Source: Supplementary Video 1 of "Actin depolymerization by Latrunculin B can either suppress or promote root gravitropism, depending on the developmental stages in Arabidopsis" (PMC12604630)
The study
The authors treat newly germinated (1.5-day-old) and older (5-day-old) Arabidopsis primary roots with Latrunculin B, a drug that depolymerises actin filaments, turn the roots relative to gravity, and examine bending, cell growth, actin filaments and the amyloplasts (starch-containing plastids) of the root cap.

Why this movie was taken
It is the untreated control, showing the root cap of a normally cultured root; a companion movie shows a cap treated with Latrunculin B. It is a single-panel fluorescence time series. Green is taken to mark plastids (amyloplasts); the paper does not state the line for this movie, but it uses a plastid marker, tpFNR:mEosFP, elsewhere. Root age, genetic background and gravity direction are also not stated for this file. The printed clock runs from 0 to 134.082 s over 40 frames, about 3.4 s apart if evenly spaced. Scale bar 10 µm.

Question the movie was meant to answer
What, if anything, do the amyloplasts in untreated root cap cells do over about two minutes, and where in the cap?

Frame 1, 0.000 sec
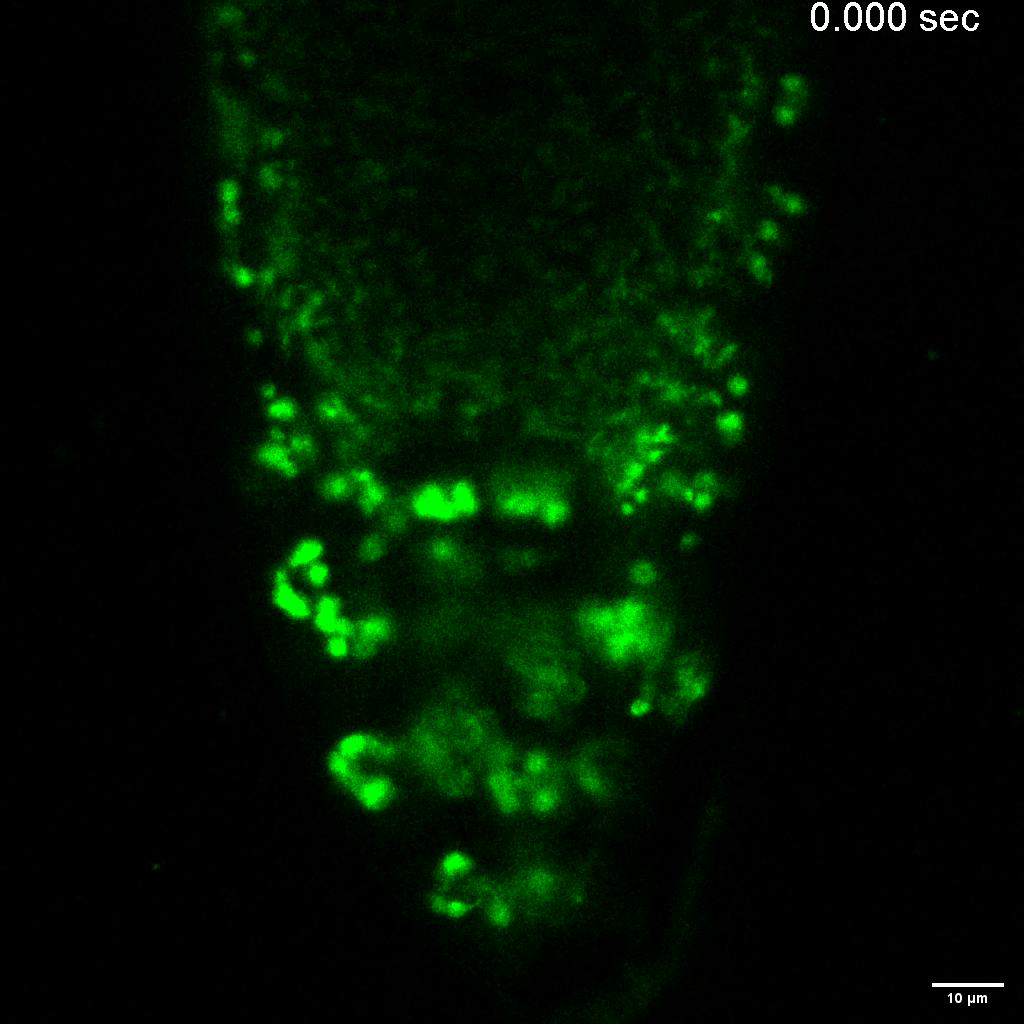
This is the tip of an Arabidopsis root, where the cap encloses the meristem. The plastid signal reports a developmental gradient: meristem cells hold fine, dim plastids, probably proplastids, while columella and flanking cap cells hold larger, brighter bodies about 2–3 µm across, consistent with starch-filled amyloplasts. From other work, columella amyloplasts act as statoliths: dense with starch, they settle to the lower side of the cell, and their repositioning there starts the signalling that redirects auxin and bends the root (PMC7601833). Actin filaments interact with them transiently, and actomyosin agitation is thought to keep the pile hopping and flowing rather than lying still (PMC7601833, PMC8039511). This untreated cap provides the baseline for asking what Latrunculin B takes away.

At this moment the amyloplasts are grouped cell by cell in successive tiers. In the tier nearest the meristem, two central cells hold theirs compactly: one as a two-lobed cluster, the other as a row along the tipward edge with fainter signal above it, as sedimented statoliths might lie, though gravity's direction is not given. Farther tipward and in the flanks, they form looser clusters and arcs around unlabelled space, probably nucleus or vacuole, so settling alone may not set their position there. The hazier groups probably lie out of focus. One frame cannot show whether any plastid is moving; the coming two minutes test that, tier by tier.

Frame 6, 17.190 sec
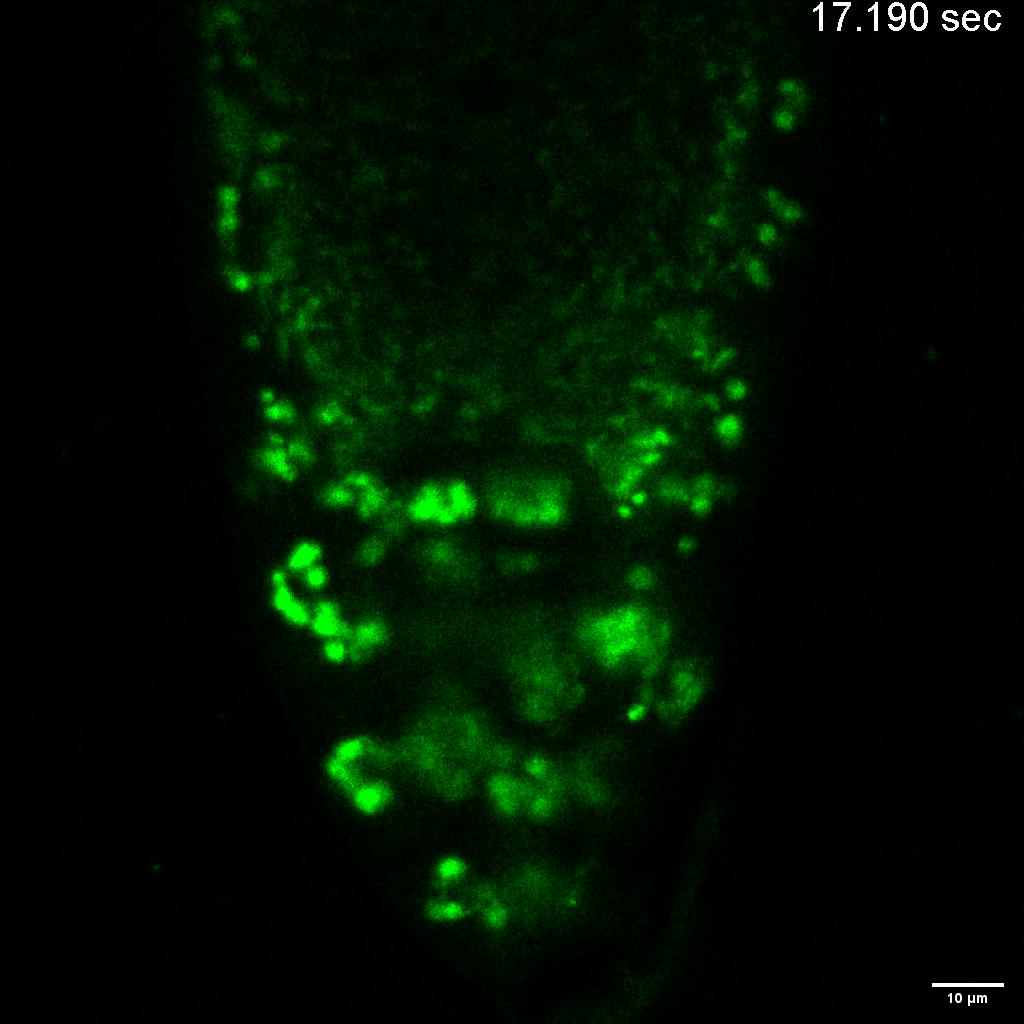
The amyloplasts nearest the meristem are already shuffling within their cells, while most plastids farther out keep their arrangement. In the upper tier, one central cell's row levels: the plastid at its flank-side end, which stood about 0.7 µm tipward of the rest, draws even with them, and the row's centre shifts about 1 µm toward it as the other end fades. The fainter signal above the row keeps almost the same share of the cell's light, so no plastids have visibly dispersed. Its neighbour keeps two lobes, and a cluster just to the flank opens into an arch. At the very tip, one plastid moves about 0.7 µm toward the pair beside it. These shifts build gradually over 17 s and stay within each cell, so they look like local jostling rather than settling. Actomyosin agitation is a likely cause, but movement in depth could also fade one end of a row, and this interval cannot separate the two. The curved chains in the flanks hold their shape.

The whole root also advances tipward by about 0.5–0.6 µm while specks outside it stay put. That is about 2 µm/min, plausible for elongation behind the cap, though slippage could do the same; this shared motion is not amyloplast movement.

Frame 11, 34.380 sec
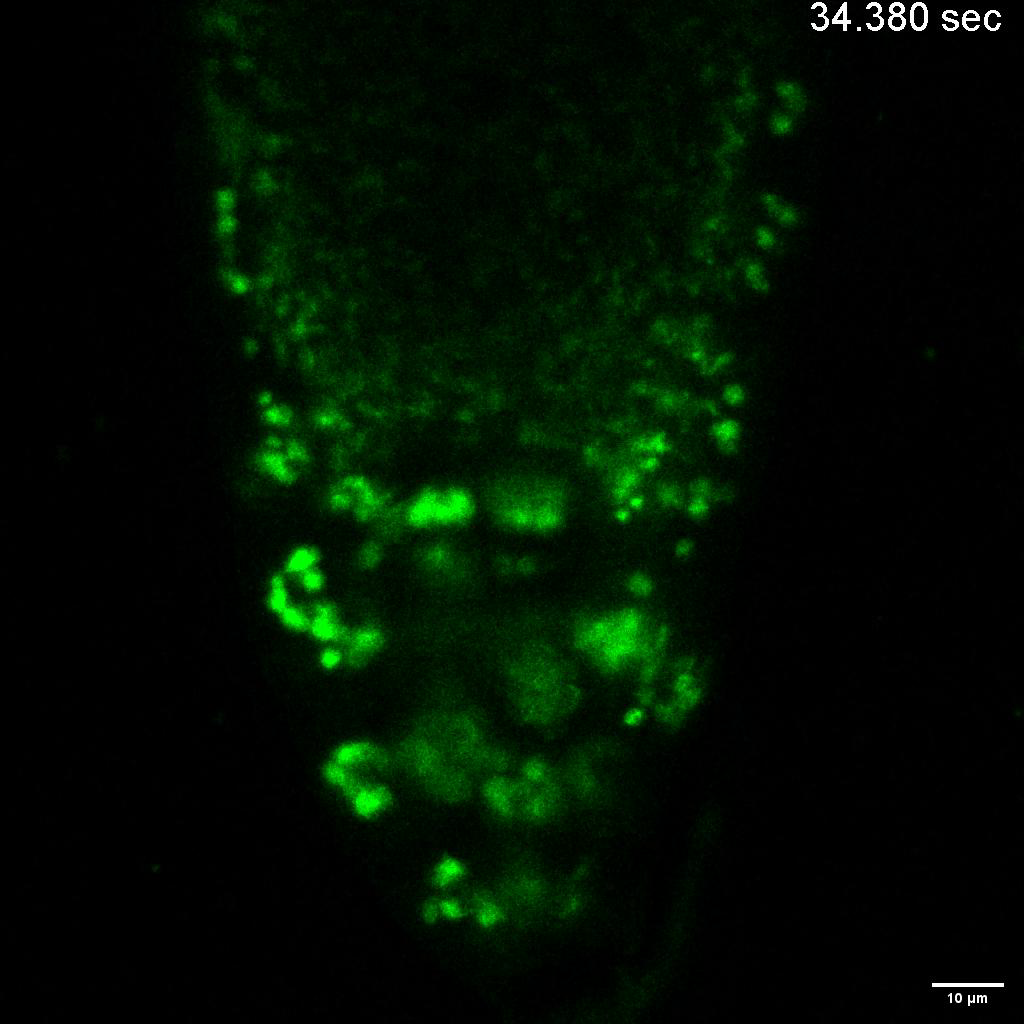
The upper-tier amyloplasts keep rearranging over short distances, but as a group they stay against the tipward side of their cells. In the cell whose row had levelled, two brighter bodies line the tipward edge beneath fainter signal, and its neighbour's two-lobed group settles from about 4.7 to 3.8 µm deep into a flatter bar. That would fit starch-heavy plastids being jostled while their weight returns them, if the tip points down. The changes are modest, though, and motion in depth could still produce them.

The flank chains barely change shape. Near the very tip the largest single displacement so far is under way: one plastid has by now drawn about 1.7 µm toward the pair beside it, and that pair, which had overlapped, now appears as two separate bodies. Small movements are therefore not confined to the upper tier.

The root advances another 0.5 µm, at its earlier rate, carrying these groups with it. No amyloplast visibly crosses its cell.

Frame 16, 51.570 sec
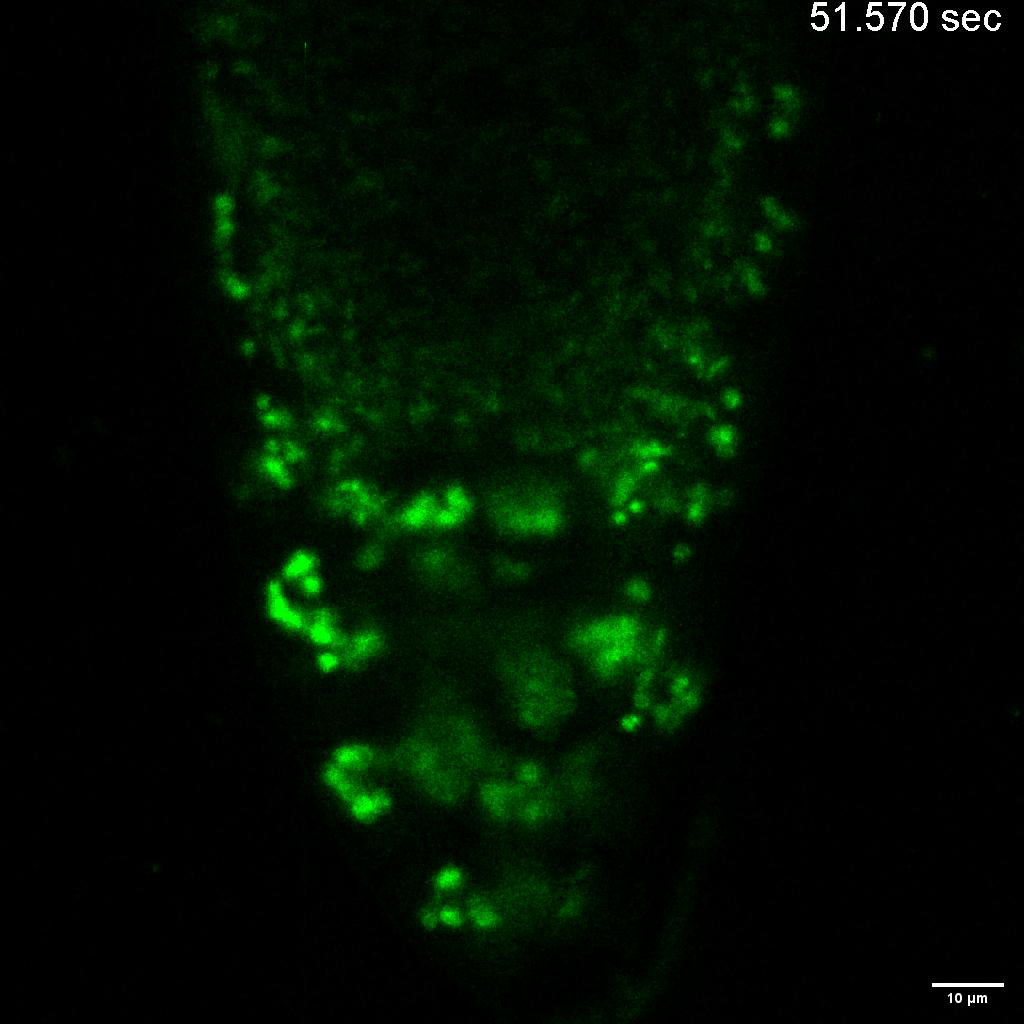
The upper-tier amyloplasts keep jostling, and one central cell now shows it most clearly. Its flat bar gathers into two clumps at 38–41 s, then loosens over the next 10 s: the plastids at the end beside the other central cell rise about 1.3 µm, to stand about 2 µm nearer the meristem than the rest, while the opposite end shifts about 0.7 µm toward the flank and a notch opens between them. Because the rise runs against the root's tipward advance, whole-root drift cannot explain it. If the tip points down, something is lifting plastids against their weight; actomyosin pulling is a good candidate, though a neighbour coming into focus from another depth could look similar. The adjacent central cell keeps its brighter tipward edge beneath haze, so the two cells are not moving in step, which favours local forces within each cell.

Flank groups change less: one cluster resolves into a clearer ring around unlabelled space, brightening slightly against the rest of the root as it does, so it is probably coming into focus. The curved chains mainly tighten or blur locally. The root advances another 0.5 µm, and still no amyloplast crosses its cell.

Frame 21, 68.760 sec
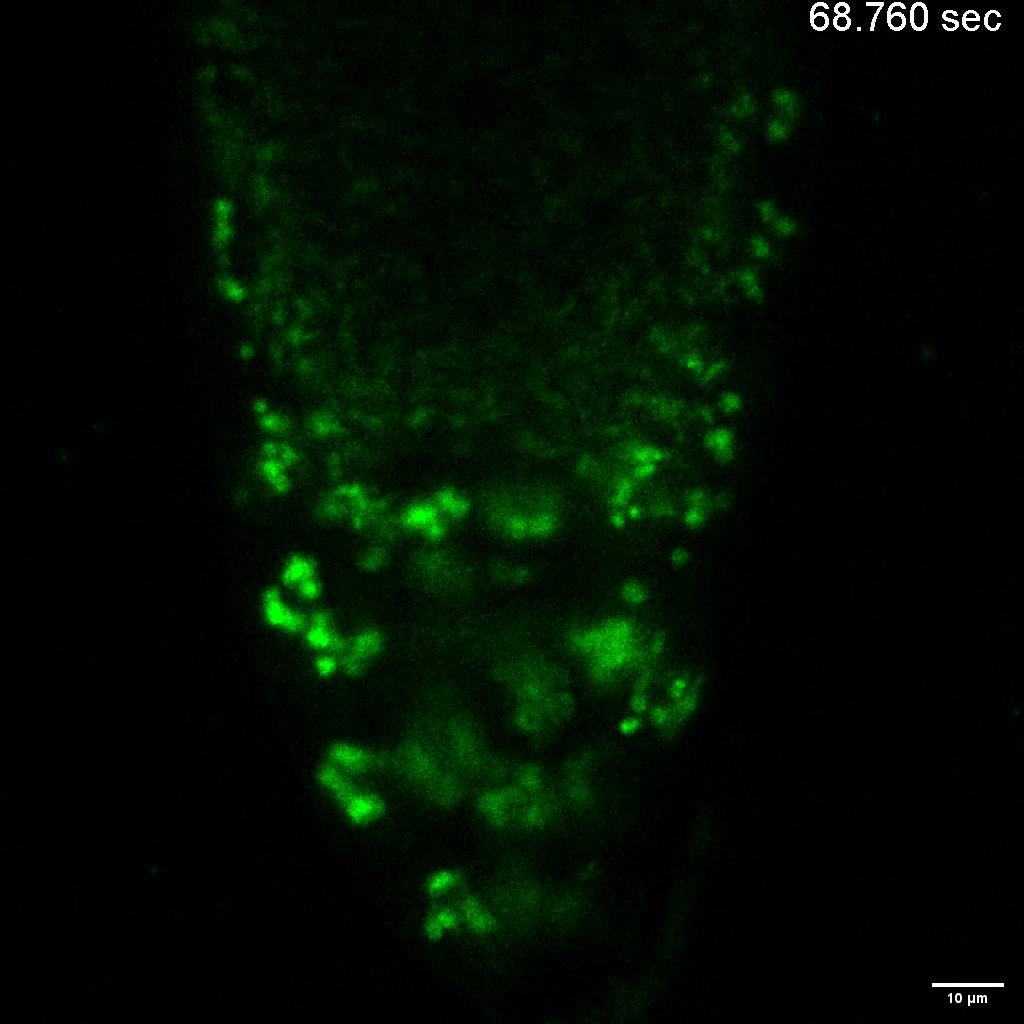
Amyloplasts at the very tip now rearrange as clearly as those in the upper tier, so the agitation is not special to the cells nearest the meristem. Four plastids there stood as a row of three with one on its meristem side; by 65 s the row has tilted, its outer member having swung about 1.4 µm tipward beyond the root's shared drift to lie about 1.7 µm tipward of its neighbour, and the opposite one has stretched into an oblique streak.

In the upper central cell, the loosened bar reclumps around a bright core, with one body projecting about 2 µm tipward of it and the raised end still nearer the meristem. Its neighbour's tipward edge resolves into separate plastids. Neighbouring plastids thus take different paths, as expected if actomyosin pulls locally against weight, though focus changes could contribute.

In the flanks, the ring around unlabelled space breaks up into distinct bodies and a gap opens in one curved chain, so these groups are slower but not fixed. The root advances about 0.5 µm, and amyloplasts stay within their cell groups.

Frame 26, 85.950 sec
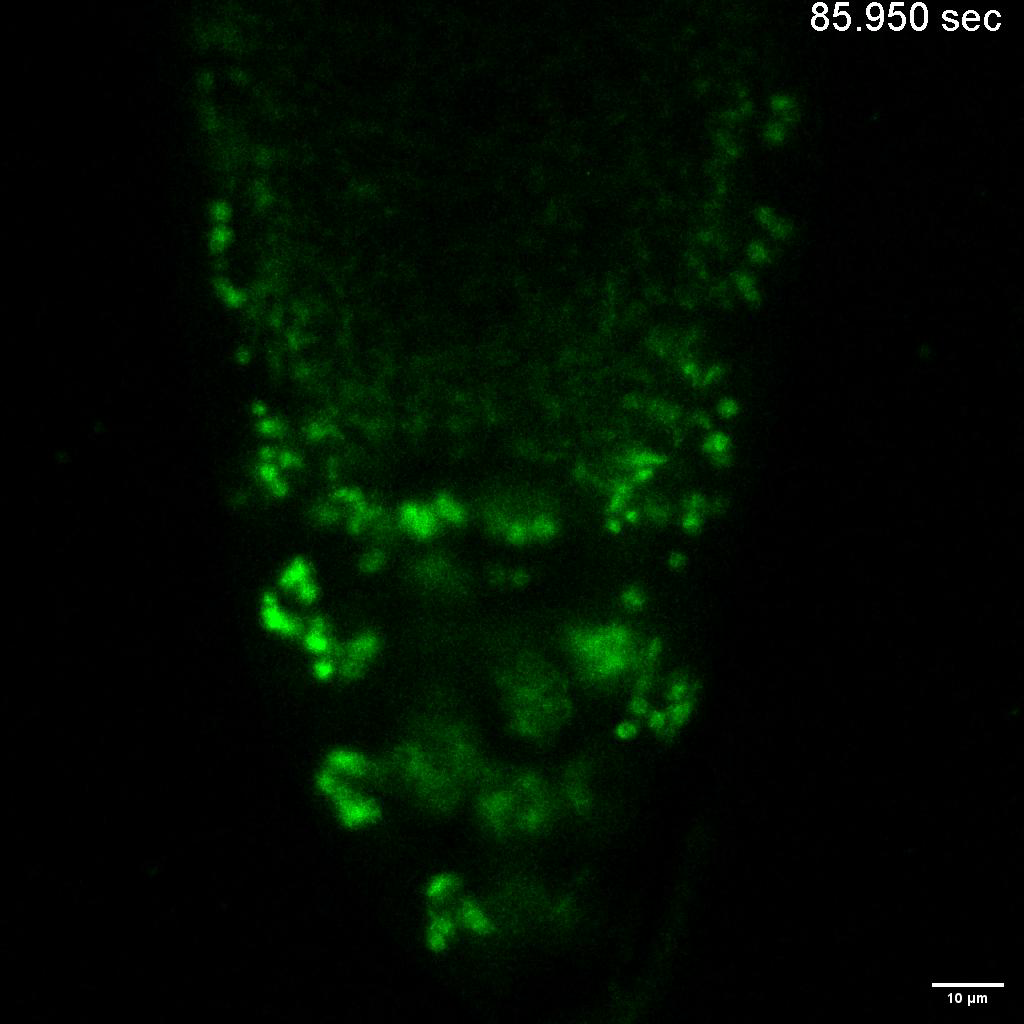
The amyloplasts keep regrouping without leaving their groups, and in the upper tier this interval brings regrouping rather than further spread. In the central cell that had loosened, the body projecting tipward is drawn back into the cluster between about 76 and 86 s, a return of nearly 2 µm, and the group then settles into two broad lobes; its raised end is still nearer the meristem. If the tip points down, weight alone would not easily pull that projecting plastid back, so a tether or actomyosin pull is plausible, though it may simply have left the focal plane. The adjacent cell's plastids still line its tipward edge.

At the very tip, the tilted row keeps turning until two members lie nearly end to end along the root axis. In the flanks, a chain beside the meristem separates into distinct bodies, while the brightest curved chain mostly holds its shape. A tipward edge cluster resolves into individual plastids and is now about a quarter brighter against the whole root than at the start, so it is probably entering the focal plane as much as rearranging. The root advances another 0.6 µm. Agitation therefore persists, but individual displacements relative to the cells stay around one to two micrometres.

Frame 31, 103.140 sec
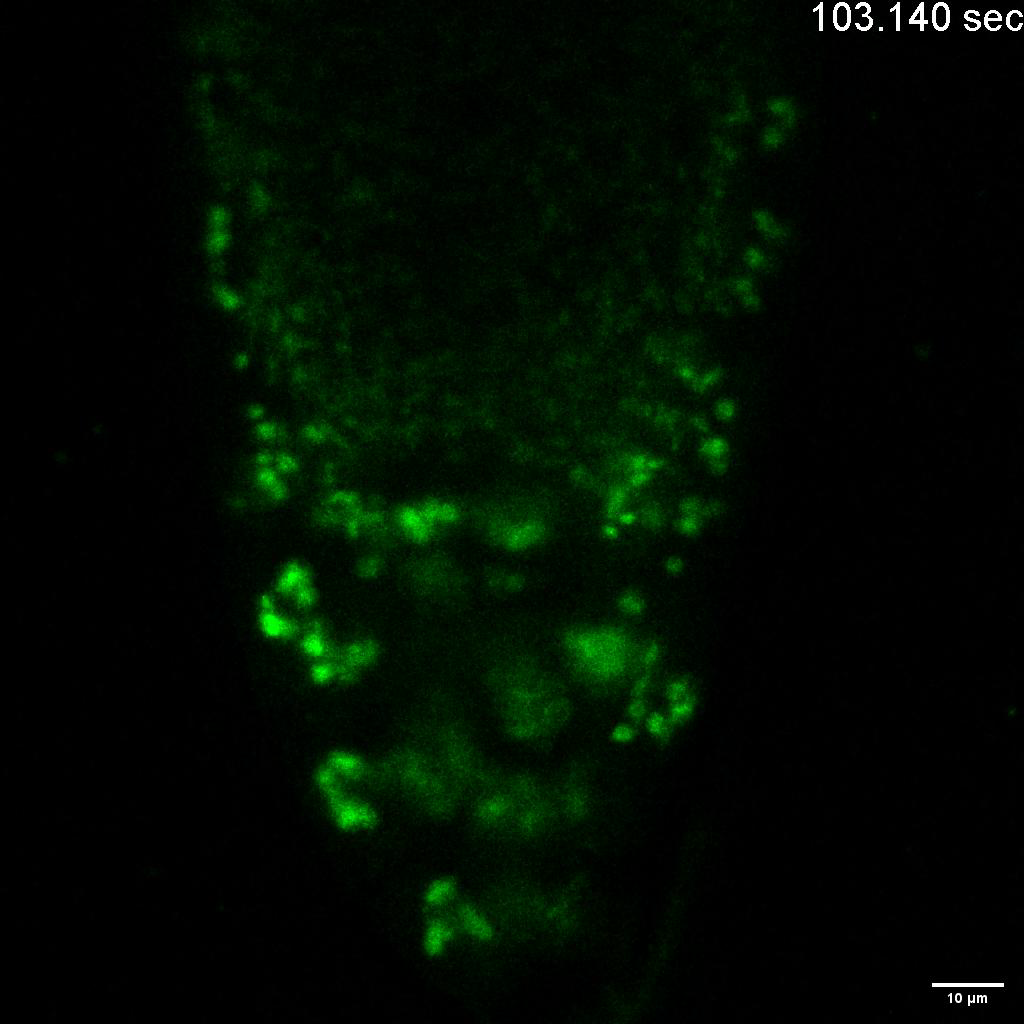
The upper-tier amyloplasts go on regrouping, and the two central cells have now shifted in opposite directions. The cell whose plastids had stayed lined up tightens its row: separate bodies merge into a smooth bar by about 93 s, then into one compact cluster near the middle of the tipward edge by 96–103 s, with faint signal still above; the row shortens from about 8 to 5 µm, and its centre lies about 0.6–0.7 µm nearer the tip than at the start. Its neighbour's two lobes become a bright core with a slender arm on the meristem side, and that group's centre has crept about 0.8–0.9 µm toward the meristem since the start. Both shifts are measured after removing the root's advance. Opposite movements in adjoining cells favour local forces, probably actomyosin, over weight acting alike on both, although a slow change of focus could merge a row or move its apparent centre.

At the very tip, the turned plastids largely keep their new arrangement, so agitation comes in bouts rather than at a constant pace. In the flanks, one end of the brightest curved chain separates into distinct bodies, while its overall curve persists. The root advances about 0.5 µm, and no amyloplast crosses its cell.

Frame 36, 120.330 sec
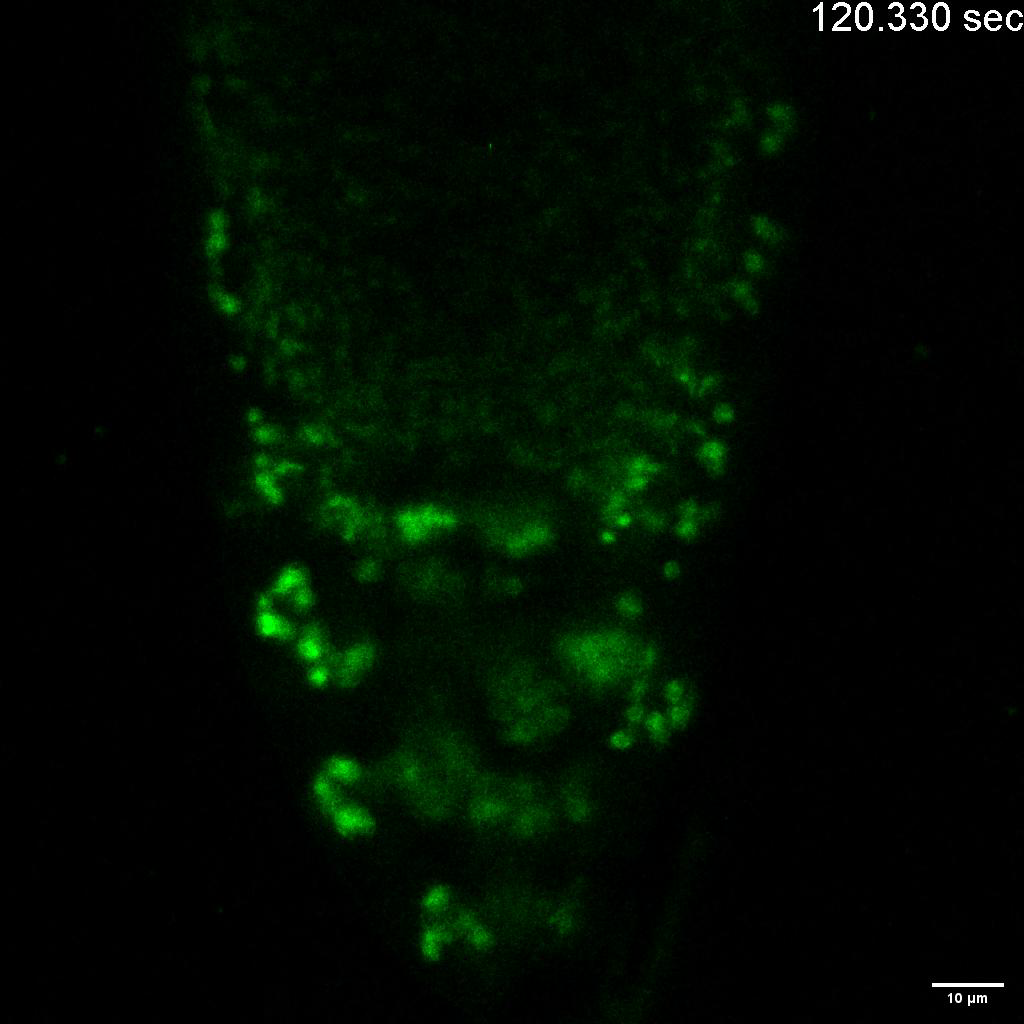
The upper-tier amyloplasts again change their groupings, opening and closing within seconds, while the slow opposite shift of the two central groups stays in place. The cell whose plastids had gathered into one cluster spreads them back along its tipward edge by about 110 s, then mainly toward one side, leaving a shallow crescent under faint signal. In its neighbour, the slender arm thickens and closes onto the bright core, giving a compact oblique bar about 0.9–1 µm nearer the meristem than where the group began. So the compact and open groupings look like passing states of a jostled pile, but the piles' positions have not reverted. Actomyosin working against weight and crowding could probably keep the pile rearranging this way, though plastids shifting in depth could contribute.

In one flank, the hazy cluster keeps its width and goes on fading against the rest of the root while the edge cluster beyond it stays brighter than at the start, as a slow change of focus across that flank would produce. At the very tip, the oblique streak shortens and bends. The bright curved chains on the opposite flank barely change. The root advances about 0.5 µm, still close to its earlier rate, and no amyloplast visibly crosses its cell.

